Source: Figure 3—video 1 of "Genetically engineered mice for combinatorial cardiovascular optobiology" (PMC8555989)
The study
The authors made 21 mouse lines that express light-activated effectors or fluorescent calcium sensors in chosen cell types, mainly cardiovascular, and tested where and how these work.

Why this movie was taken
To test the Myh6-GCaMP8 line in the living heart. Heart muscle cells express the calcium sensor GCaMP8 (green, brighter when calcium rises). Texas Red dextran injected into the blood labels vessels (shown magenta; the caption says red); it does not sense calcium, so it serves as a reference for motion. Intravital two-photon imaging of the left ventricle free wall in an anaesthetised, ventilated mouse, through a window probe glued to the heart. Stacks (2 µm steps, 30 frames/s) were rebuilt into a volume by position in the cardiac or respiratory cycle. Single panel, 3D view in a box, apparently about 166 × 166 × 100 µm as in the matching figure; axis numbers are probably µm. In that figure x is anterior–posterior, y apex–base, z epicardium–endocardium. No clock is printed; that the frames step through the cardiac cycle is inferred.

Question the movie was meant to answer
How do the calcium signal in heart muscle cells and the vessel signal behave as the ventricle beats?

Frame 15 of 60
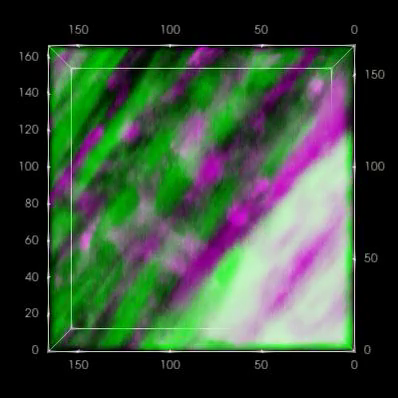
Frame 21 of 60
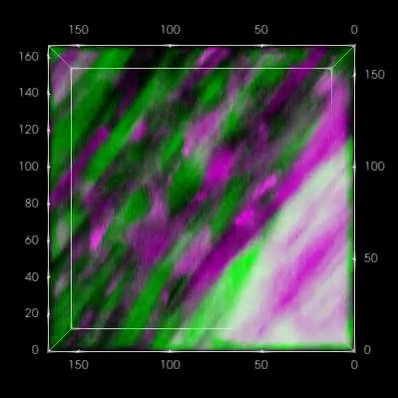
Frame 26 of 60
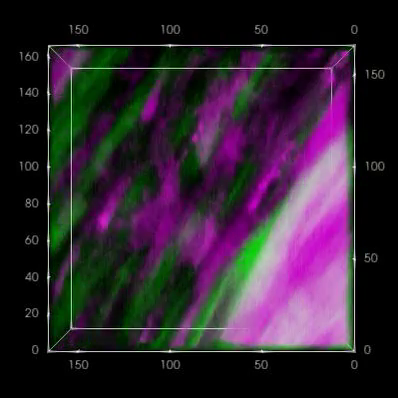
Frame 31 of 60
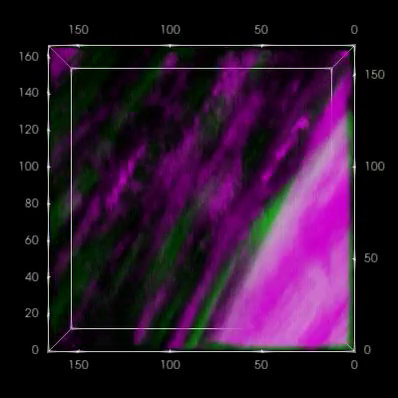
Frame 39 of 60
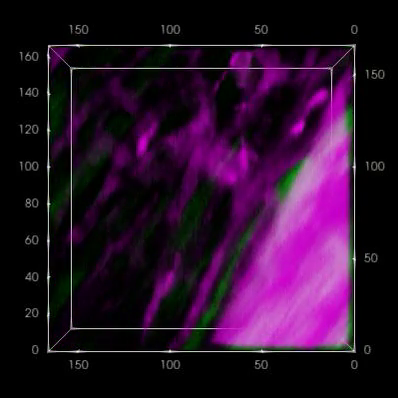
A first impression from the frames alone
A GCaMP8-bright wedge travels with the wall and never goes dark. Seen: a compact wedge lies low on the corner border in frames 9-22. It slides along the fibre axis through frames 26-33 and rests higher on the same border in frames 39-54. By eye it travels about as far as the vessels, so it looks like one tissue element. It dims in diastole but stays visible when central myocytes are nearly black, and it brightens again at frame 56. The notes explained the leftover as resting signal or out-of-step depth; co-movement favours the first. Inference: it could be a myocyte with high sensor expression, one with high diastolic calcium or slow removal (for example, stressed near the glued window), or an autofluorescent structure with a cycling cell overlapping it.

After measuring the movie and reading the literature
Green wedge is a partly covered bright patch
In this one movie of a beating mouse heart, a green wedge that never goes dark appears to be the uncovered edge of a larger bright patch of muscle beside an over-bright red layer, and much of that bright corner keeps a similar resting glow, so the wedge itself is not special.

Does one heart muscle cell stay loaded with calcium while its neighbours relax? That needs raw slices, depth, a calcium-independent myocyte marker and a GCaMP-negative heart. None is available, so the cause of the resting glow stays untested. What follows concerns one wedge in one movie.

The observation holds for frames 18-60. The wedge travels about 101 px between frames 22 and 46. It follows 2 of 6 vessel features closely; two others correlate but move less, and two traces disagree, probably lost. Its green falls from about 241 to 105-113 without going dark, then rises from frame 54. Before frame 18 it is part of a broad bright band.

The colour overlay makes it look isolated. In green alone it is the margin of a larger bright patch, whose peak lies under the magenta corner in 6 of 8 frames profiled and in the wedge itself in 2. The corner's magenta is flat near 200-205. Over frames 25-54 its edge shifts only a few pixels, while muscle slides nearly parallel to it; in systole the edge does shift. The same strip can thus stay exposed, which fits the reader's view of one tissue element.

Nor is its resting glow special within the corner. Measured with one patch size, its resting-to-early ratio is 0.44. Among the 12 brightest covered patches the range is 0.39-0.60, and 8 equal or exceed the wedge; dim covered patches fall to 0.05. The display's ceiling and black floor favour such a trend (inference). One result goes against a pure brightness account: uncovered patches of equal brightness rest lower, 0.12 against 0.39 in one bin. Depth, a patchy green offset or truly higher resting calcium in the corner would all fit. The wedge's half-decay is late, but its fall takes 6.6 frames, within the 4.9-9.1 of six other zones. The frame-56 brightening is shared by the corner and comes with a straight reconstruction seam.

The reader's mildest option survives: a brighter patch, through sensor amount, depth or optics. Figure 3G shows uneven native GCaMP8. A cell-specific calcium fault is not supported.

The paper shows the sliver unlabelled in Figure 3H and plots only a regional average. The nearest paper opened, PMC6079295, excludes the surface layer for autofluorescence and reports raised GCaMP signal at a laser lesion. What is left as new is a point about display, so interest is low.

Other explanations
1. High diastolic calcium or slow removal in the wedge alone (about 5%). For: half-decay at f26.3, against 22.1-25.0 in 5 of 6 other zones (the sixth, the low border strands, 26.6). Against: the 75-to-25% fall takes 6.6 frames, against 4.9-9.1 in the six other zones; peak clipping delays apparent half-decay; 14 of 48 covered patches match or exceed its resting ratio.
2. Raised diastolic calcium across the whole superficial corner, for example from window or glue stress (about 10%). For: the corner's ratio exceeds that of equally bright tissue elsewhere. Against: nothing measured separates it from depth, sensor amount or an offset; no injury marker.
3. A fixed green offset, autofluorescence or Texas Red bleed-through (about 12%). For: the same corner excess; PMC6079295 dropped its top 15-30 µm to avoid autofluorescence. Against: the wedge is the low-magenta spot (about 27), and the darkest 1-10% of green pixels under magenta ~204 fall to 1-15, so a uniform offset is rejected, a patchy one not.
4. Different cells in the wedge at each phase (about 3% for f18-60). Against: continuous track and close match to 2 of 6 vessel features. Undecided before f18.

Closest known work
PMC6079295 (opened; its figures not viewed) is nearest: the reconstruction method the source appears to use, with GCaMP6f. Same: renderings by cardiac phase, single-cell traces, mean in-plane displacement about 32 µm on each of two axes, top 15-30 µm excluded because of autofluorescence. It also reports raised GCaMP6f fluorescence at a laser lesion and unsynchronised myocytes below it. Differs: deliberate injury and raw data. Left as new here: only the reading of this sliver as an uncovered edge, a point about display, not biology. PMC11367956 and PMC4251286 were seen in search results only, not opened.

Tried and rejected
Wedge as a moving intersection outrunning the tissue: suggested by template matching and flow, not by kymographs of two vessel features; the ridge trace gave 77 and 83 px against 102, so a modest overshoot is not excluded. Slower removal: later half-decay but no slower fall. Uniform bleed-through: rejected by dark green bands under saturated magenta. Brightness alone: not enough, since covered and uncovered patches differ at matched brightness. My first zone comparison mixed metrics, a mean for the wedge and 90th percentiles elsewhere; a check repeats it with one patch size. Patches in a check follow the wedge's path, which fits some tissue poorly. Second movie unusable: zero floor.

